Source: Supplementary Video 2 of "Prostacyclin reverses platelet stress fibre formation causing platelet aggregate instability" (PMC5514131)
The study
The authors let human platelets adhere to fibrinogen, either spread on coverslips or from whole blood under flow, and test what PGI2, added after the platelets have already been activated, does to them and to their actin cytoskeleton.

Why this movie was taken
It is the buffer-only condition of the flow experiment, filmed for comparison with a PGI2 perfusion. Whole blood stained with the fluorescent dye DiOC6 (10 µM; platelets and thrombi appear bright on grey) was first flowed for 2 min at 1000 s-1 through a biochip channel coated with fibrinogen (300 µg/ml), so thrombi are already present when the movie starts. Tyrode's buffer without PGI2 was then perfused at the same shear rate, at 37 °C. Single greyscale panel. The yellow clock runs from 0 to about 1 min 59 s, although the stated perfusion lasted 10 min; whether this is only part of it is not stated. No scale bar; flow direction not given.

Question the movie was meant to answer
What happens to preformed thrombi, in number, size and position, while buffer alone flows over them?

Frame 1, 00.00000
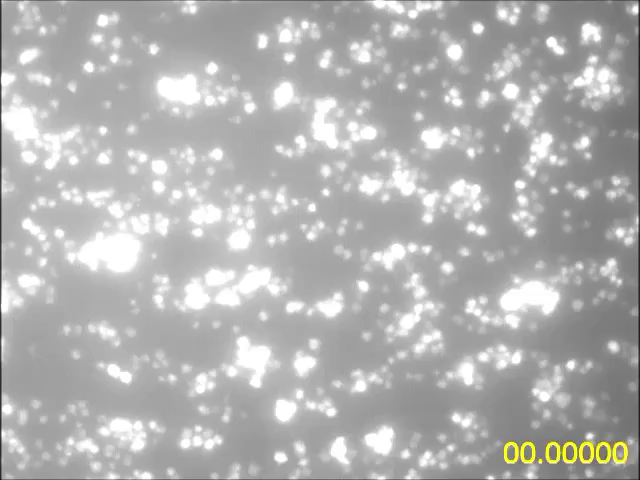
Human platelets have already captured the fibrinogen surface and begun building on one another. From other work, platelets hold immobilised fibrinogen through integrin αIIbβ3; activation raises its affinity, and released ADP and thromboxane A2 recruit further platelets, which fibrinogen bridges between their integrins. Actin, linked to the integrins through talin, lets adherent platelets spread, pull and resist drag. PGI2 opposes this by raising cAMP, but here only buffer will flow at 1000 s⁻¹. The test is therefore whether existing bonds hold under shear once blood no longer supplies new platelets, giving the baseline for any PGI2 effect.

At time zero the deposit is patchy: single DiOC6-stained platelets and loose clusters of a few cells lie between stretches of surface with no resolved platelets, while a handful of much larger thrombi have merged into masses where individual cells cannot be distinguished. Their intensity probably reflects several stacked layers, though saturation hides their true height, and DiOC6 also stains leukocytes, so an occasional large bright body could be one. This spread of sizes suggests that growth concentrated at a few sites, probably where early adherent platelets recruited others. One frame cannot show which cells are firmly anchored, so stability remains to be tested.

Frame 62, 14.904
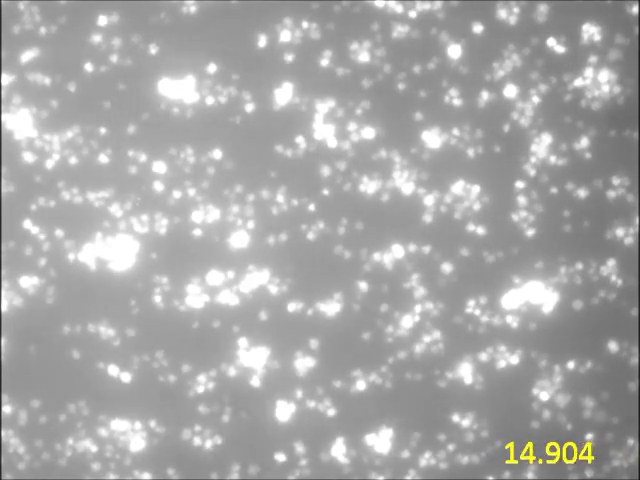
The thrombi and single platelets hold their places through the first 15 s of perfusion. The large masses keep their outlines, and the small clusters between them keep the same arrangement, with no clear detachment, sliding or breakup. Even thinly attached platelets stay put, so the bonds made during the blood phase, probably many αIIbβ3-fibrinogen contacts per cell, outlast the drag. That drag is also milder than the matched shear rate suggests: buffer is several times less viscous than blood, so wall stress should be lower, and collisions with red cells should be much rarer.

Faint, parallel streaks cross the field in single frames during these 15 s. They are probably stained blood cells carried by above the focal plane, so the flow is running and has not yet cleared all blood from the channel. None of them adds visibly to the deposit, so no growth is seen.

DiOC6 signal falls slightly in the cells and the background together, so the marginally tighter edges of the saturated thrombi probably reflect bleaching or dye washout rather than contraction or platelet loss. Fifteen seconds is too short to exclude slow detachment.

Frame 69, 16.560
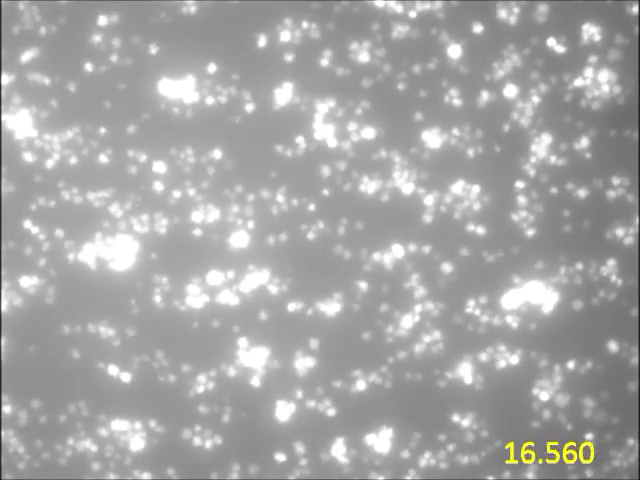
The thrombi and single platelets stay firmly arrested over these 1.7 s. Each cluster keeps its arrangement, the small platelets around the large masses stay in the same places, and none visibly creeps, steps or leaves. That fits integrin-mediated arrest: in other work, platelets held mainly by GPIb on von Willebrand factor move in stop-and-go steps under shear as those short-lived bonds break and re-form, whereas αIIbβ3 on fibrinogen holds them still. Here the integrin bonds are probably numerous enough that when one breaks, its neighbours carry the load until it re-forms.

The thrombi also show no measurable contraction or spreading, though saturation would hide small changes inside the large masses. So short an interval adds little to the test of slow detachment.

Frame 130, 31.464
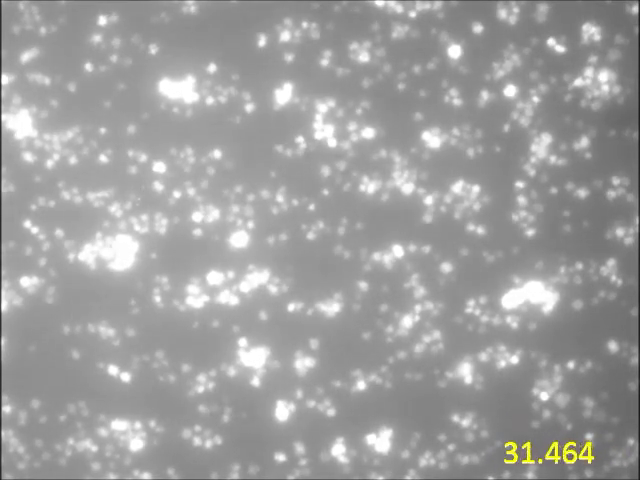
The thrombi and single platelets stay arrested through half a minute of buffer flow. The large masses keep their outlines, and the small platelets around them keep the same neighbours, with no clear loss, sliding or shedding of pieces. Buffer should be sweeping away the ADP and thromboxane A2 that platelets release. In other work, loosely packed aggregates can come apart when ADP signalling through P2Y12 is blocked, because αIIbβ3 drifts back toward low affinity. Nothing like that shows here, so bonds already occupied by fibrinogen probably persist on their own, helped by outside-in signalling through the integrin to actin, or by agonist trapped between packed platelets.

As DiOC6 signal declines further, one large mass drops partly out of saturation and shows separate lobes within an unchanged outline, which supports it being an aggregate of many platelets. Background falls too, so bleaching or dye washout explains this better than thinning, though loss from the top layers cannot be excluded.

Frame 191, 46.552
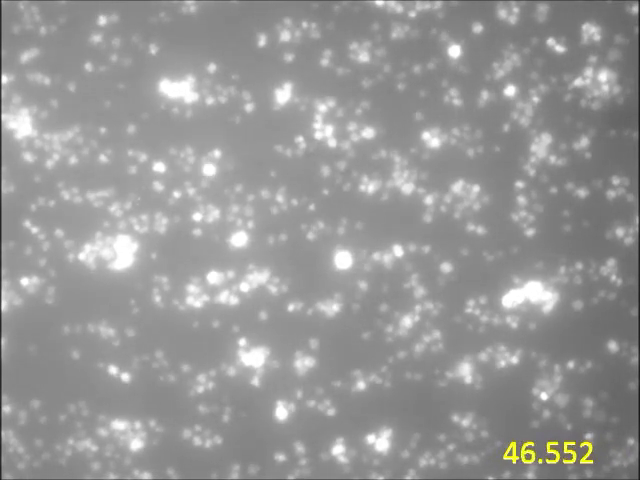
Two new cells have joined the deposit while the existing thrombi and platelets keep their places. A large, round, strongly DiOC6-stained body touches down at about 43 s on sparsely covered surface beside a small cluster. It looks roughly twice as wide as a single platelet, allowing for glare, so it is probably a leukocyte, though a compact clump of platelets is possible. A smaller round body appears at 46.0 s over an attached platelet; it could be another leukocyte or a small aggregate shed upstream.

The larger cell slides away from the neighbouring cluster by about two thirds of its diameter in 3.5 s, fastest at touchdown and slower with each second. Free flow would have carried it out of the field, so short-lived bonds are probably braking it: in other work, leukocyte PSGL-1 binds P-selectin that activated platelets expose. A uniform round body cannot show whether it rolls or slips.

Not every contact lasts. At about 34.8 s a platelet-sized body catches on a pair of attached platelets, sits still for nearly 2 s and is gone by 37 s, leaving the pair in place. Newcomers with few bonds can therefore be pulled off by the same flow that the older platelets resist.

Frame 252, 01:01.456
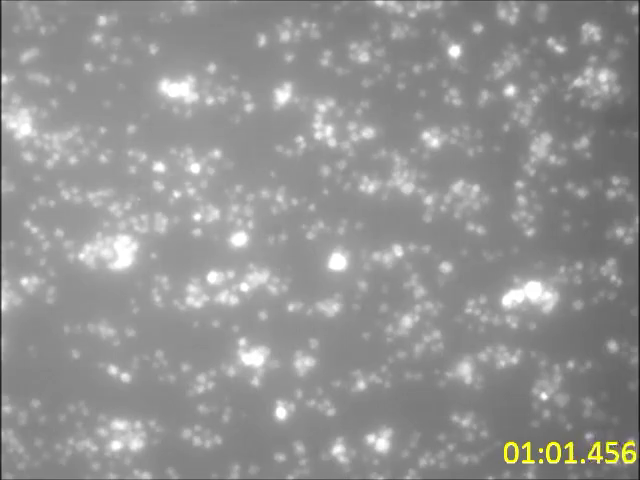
The larger arrival, probably a leukocyte, has nearly stopped. It slips about another third of its diameter over these 15 s in roughly the same direction, but almost all of that happens before 58 s, and it barely shifts afterwards. Its round outline also becomes slightly angular. If the cell is about 10 µm wide, its average speed is near 10 µm/min, well above the 90 µm/h reported for leukocytes crawling on thrombi (PMC10443630), so passive slipping under drag fits better than crawling. In other work, P-selectin binding and chemokines activate leukocyte Mac-1, which grips fibrinogen and platelet GPIb; a similar strengthening could be under way.

The smaller arrival holds its first site for only about a second. Between 46.9 and 47.5 s it jumps about one diameter the same way, smeared in mid-move in one frame, and is caught beside other platelets, where it stays for the next 14 s. That looks like a weak tether failing and a firmer one catching, probably downstream. The platelet under its first site remains, so the tether gave way without pulling that platelet off.

The older thrombi and single platelets remain anchored with no clear net loss after a minute, so movement is confined mainly to late arrivals. Small rearrangements inside loose clusters remain hard to resolve.

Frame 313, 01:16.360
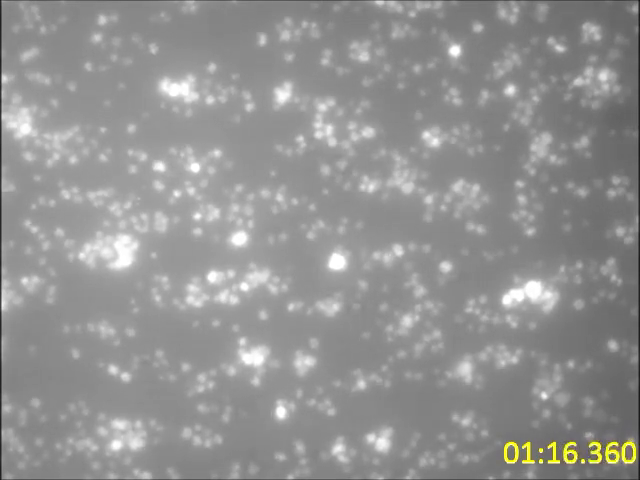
The larger late arrival, probably a leukocyte, is now firmly arrested. At its previous average speed it should have slipped another third of a diameter in these 15 s, yet it shows almost no displacement, so its slow slide has ended in a firm grip. Its slightly angular outline persists, which could reflect flattening onto the surface, though saturation blurs its edge. Mac-1 bonds to fibrinogen or platelets could hold it, but no marker here tests that. The smaller arrival also keeps its second site.

At about 67.2 s a small stained body catches against the larger cell for two frames, then is gone by 67.5 s without moving it. The arrested cell thus offers a brief foothold that does not mature into lasting adhesion.

The flow itself can now be read. Twice, a streak stops partway across the field in one frame and continues from about there in the next, as a stained cell carried above the surface would. It travels in the same direction that both late arrivals slipped, so their movement was downstream.

The older thrombi and single platelets keep their outlines and neighbours, with no clear loss, growth or shedding. After 76 s, the buffer baseline remains stable adhesion, though slower loosening over the full 10 min remains untested.

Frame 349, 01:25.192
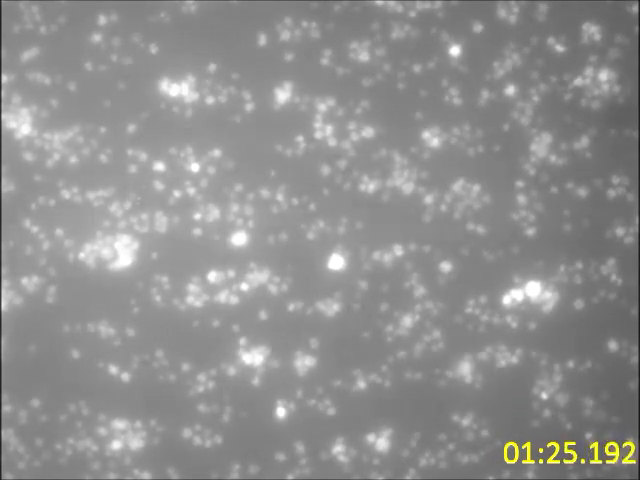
The thrombi and single platelets stay anchored for another 9 s, with no clear loss, sliding, growth or shedding. No new cell settles on the surface either. The larger late arrival, probably a leukocyte, shifts by no more than the measurement error. That makes about 24 s of near-standstill since it slowed, which supports firm arrest over continued crawling. The smaller arrival also stays in place.

The platelets show no resolvable spreading or retraction, and the big masses keep their lobes and outlines. This suggests that adhesion and pull are near balance: integrin contacts, probably still coupled to actin, carry the drag without the cells visibly changing shape. Actin is not labelled, however, so filaments could be turning over inside platelets that look still. Bonds may likewise be breaking and re-forming without any cell moving. Stillness therefore shows that adhesion is maintained, not that the cells are inactive.

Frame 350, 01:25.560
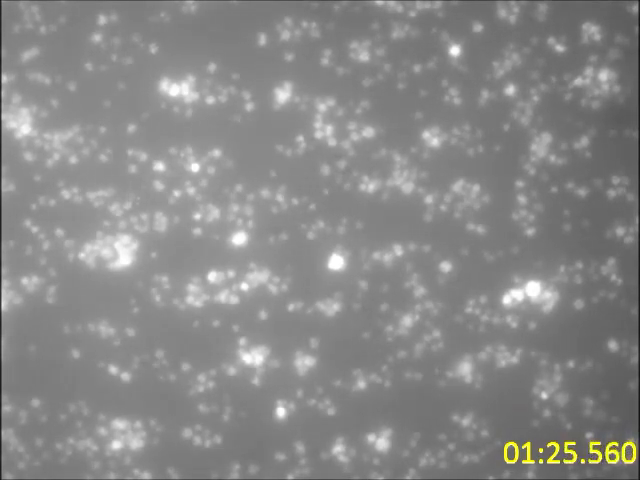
The thrombi and single platelets stay bound over these 0.37 s, and no cell visibly leaves, arrives or shifts. Even so short an interval is informative about attachment: at 1000 s⁻¹, fluid about 1 µm above the surface moves near 1 mm/s, so a freed platelet would probably travel hundreds of micrometres. Every platelet that keeps its place in both frames must therefore be held by the surface or by its neighbours. The two late arrivals also remain arrested.

The signal does change, abruptly and everywhere: background and cells darken together, the background by about 5%, across the whole field. The bright lobe of one large mass looks smaller because more of it falls below saturation, and the mass keeps its outline and neighbouring platelets. Platelets stand out from the background almost as strongly as before, so this is not loss of platelets or of their dye. A change in lamp or camera level, or clearing of glowing fluid above the deposit, could each produce it. Individual integrin bonds could break and re-form many times in this interval, but enough evidently stay closed on each cell to hold it. Slow loosening remains untested on this timescale.

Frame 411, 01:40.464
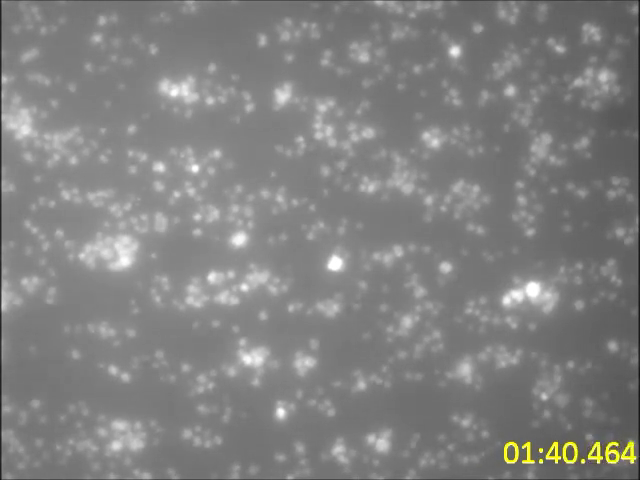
The thrombi and single platelets stay anchored for another 15 s, with no clear detachment, growth or new arrival. The larger late cell, probably a leukocyte, has now barely moved for about 39 s, and the smaller one also holds, so both arrests look durable.

The largest mass between the small clusters has dimmed enough to show platelet-sized bodies inside an unchanged outline. These bodies keep their arrangement, so the aggregate is holding together as well as holding on. Platelets resting on other platelets, rather than on the coating, probably depend on fibrinogen bridging αIIbβ3 between neighbours, and those links evidently survive the buffer drag too.

DiOC6 accumulation depends partly on membrane potential, so depolarization could contribute to the dimming, but the background fades as well, which favours bleaching or washout. In the PGI2 comparison, lower brightness alone would therefore not show disaggregation; lost or displaced platelets would be stronger evidence.

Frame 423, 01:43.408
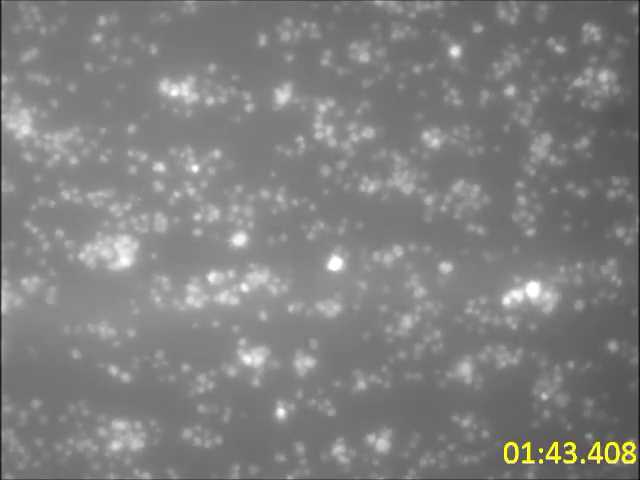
The thrombi and single platelets stay bound for these 3 s. The large masses keep their outlines and internal arrangement, the small clusters keep their neighbours, and both late arrivals remain arrested, so the balance between adhesion and drag is unchanged.

A faint, diffuse streak crosses the sparsely covered surface below the largest lobed mass at the end of the interval, running the full width of the field. No platelet beneath it moves or is lost, so it is not a change in the deposit. It is one of many such streaks seen since the start, all nearly parallel and each at its own height across the field, and some continued downstream from one frame to the next. They are therefore best read as stained cells or fragments carried past out of focus: at 1000 s⁻¹, something 10 µm above the surface travels near 10 mm/s and would smear into a streak within a single exposure. Flow is thus continuing, and blood-derived bodies keep passing, nearly all without being captured. A streak cannot identify the cell.

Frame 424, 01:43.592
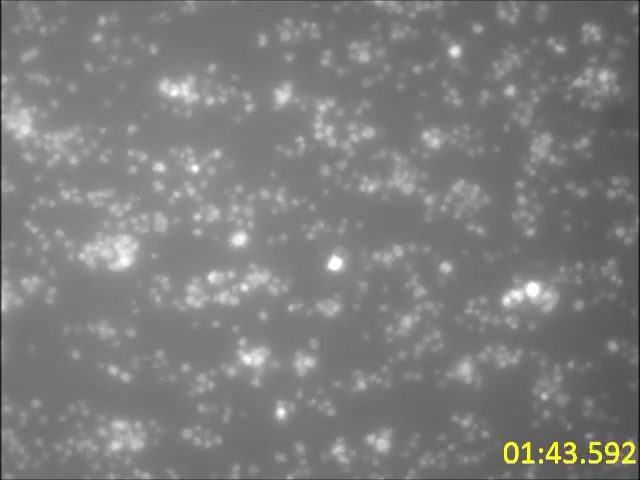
The thrombi and single platelets stay bound over these 0.18 s, and both late arrivals remain arrested. The diffuse streak over the sparsely covered surface has gone, and the platelets beneath it are unchanged in position and grouping, so whatever produced it did not attach, and it took no visible platelets with it.

Disappearing this quickly fits a stained cell or fragment carried past above the focal plane: at the roughly 10 mm/s expected 10 µm above the surface, it would cover nearly 2 mm in this time. Like the many parallel streaks before it, it shows that blood-derived material still passes in the buffer and almost always goes uncaptured, perhaps because it travels too far from the surface for its receptors to reach fibrinogen or platelets. What kind of body it was remains a guess. The interval adds nothing on slow loosening.

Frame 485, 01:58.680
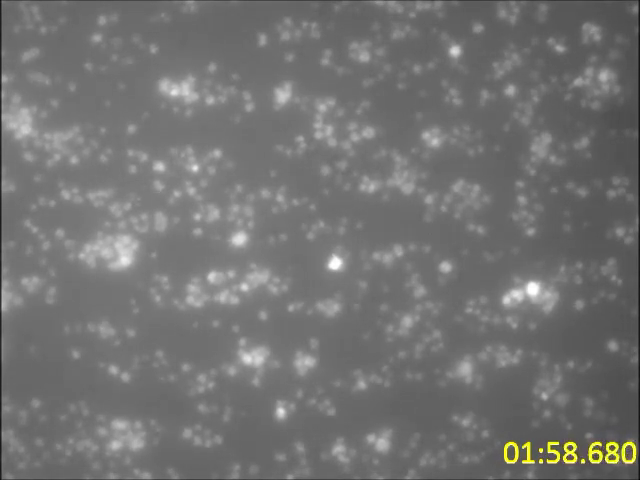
The thrombi and single platelets remain anchored for the last 15 s, completing almost two minutes of buffer perfusion with no clear loss among roughly 700 resolvable bodies. The largest lobed mass keeps its outline and the arrangement of its platelet-sized bodies, the surrounding clusters keep their neighbours, and both late arrivals stay arrested. The cells and background dim by about a tenth together, again pointing to bleaching or dye washout.

For the movie's question, buffer leaves the preformed thrombi essentially unchanged in number, outline and position, apart from the two added cells. Bonds formed during the blood phase, probably αIIbβ3 holding fibrinogen on the coating and between platelets, evidently persist after whole blood is replaced by buffer carrying only scattered stained bodies. Platelets lost or displaced within two minutes of PGI2 would therefore be hard to blame on shear alone, and would suggest that cAMP signalling had weakened these bonds or their actin support. Actin and integrin state are unseen here, and slower loosening over the stated 10 min remains untested.

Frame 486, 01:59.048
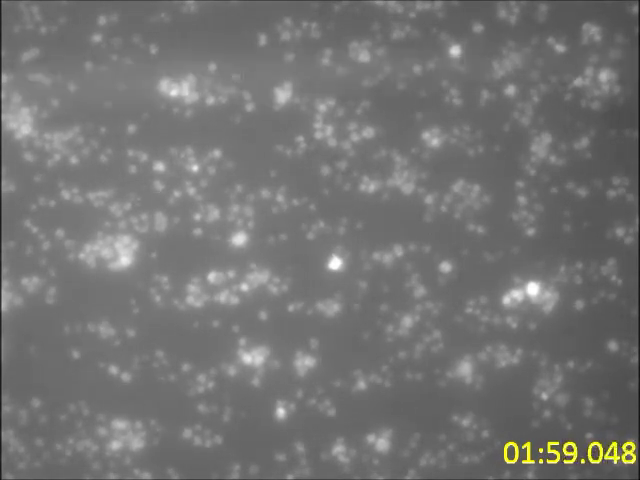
The thrombi and single platelets stay bound over these last 0.37 s. The lobed masses keep their outlines and internal arrangement, the small clusters keep their neighbours, and both late arrivals remain arrested.

Another faint, diffuse streak now crosses the sparsely covered surface around the upper elongated thrombus. No platelet beneath it moves. It runs parallel to the many streaks seen since the first seconds, so it is probably one more stained cell or fragment smeared by flow above the focal plane. Such bodies have kept crossing at different sites in single frames, which uneven light would not do. The perfusion is therefore still running at the end, and the deposit's stillness is not due to stopped flow. The adherent platelets are resisting real drag, as a baseline for PGI2 requires.

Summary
Activated human platelets hold a fibrinogen coating, and probably one another, through integrin αIIbβ3; actin is thought to anchor those bonds inside the cell. At the start, single platelets, small clusters and a few large thrombi already cover the surface in patches. Through almost two minutes of buffer they keep their positions, outlines and neighbours (0, 31, 85, 103 and 119 s), so adhesion and cohesion outlast both the drag and the replacement of blood by buffer. DiOC6 signal falls in cells and background together, mostly bleaching or dye washout, and unmasks platelet-sized bodies inside the masses. An abrupt field-wide dimming at about 85 s accompanies no platelet loss.

Two cells join. A large round one, probably a leukocyte, touches down at about 43 s, slides downstream, and is almost still from about 58 s. A smaller one appears at 46.0 s, jumps one diameter downstream by 47.5 s and then holds. Other bodies catch only briefly, at about 35 and 67 s. Parallel streaks throughout, probably stained cells passing above the focal plane, show that flow continues.

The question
Under buffer, the preformed thrombi stay essentially unchanged in number, outline and position, apart from the two late arrivals. The 0, 31, 85 and 119 s frames show this best, because the same clusters and isolated platelets can be matched throughout, with no clear loss among roughly 700 resolvable bodies. The shrinking bright areas follow mainly from fading out of saturation, so they do not show disaggregation.

The movie answers clearly for number and position over two minutes, but only partly for size: early saturation hides thrombus height and small losses from upper layers. It does not cover the stated 10 min, shows one field, and cannot itself show any PGI2 effect.

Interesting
1. The large late arrival goes from sliding to standstill. It could be a leukocyte tethering by PSGL-1 on platelet P-selectin, then gripping fibrinogen or GPIb through Mac-1. The slowing and its downstream direction are certain; identity and receptors are guesses. Test with CD45 and CD41 labels and P-selectin or Mac-1 blocking antibodies.

2. New contacts have very different lifetimes. One small body leaves within half a second, a platelet-sized one after nearly 2 s, another slips and re-catches, while the old deposit never lets go. Bonds may strengthen with contact time and number, or the late bodies may be less activated. The lifetimes are clear, the reason is a guess. Test with labelled platelets added in buffer, with and without an αIIbβ3 blocker, and count dwell times.

3. Some compact round bodies remain at or near saturation after the surrounding thrombi have faded below it. They may be leukocytes embedded in or beside thrombi, with more stained membrane. Their high brightness is clear, but saturation hides whether they fade more slowly, and confidence in identity is low. Test with a nuclear dye, CD45 and an unsaturated exposure.

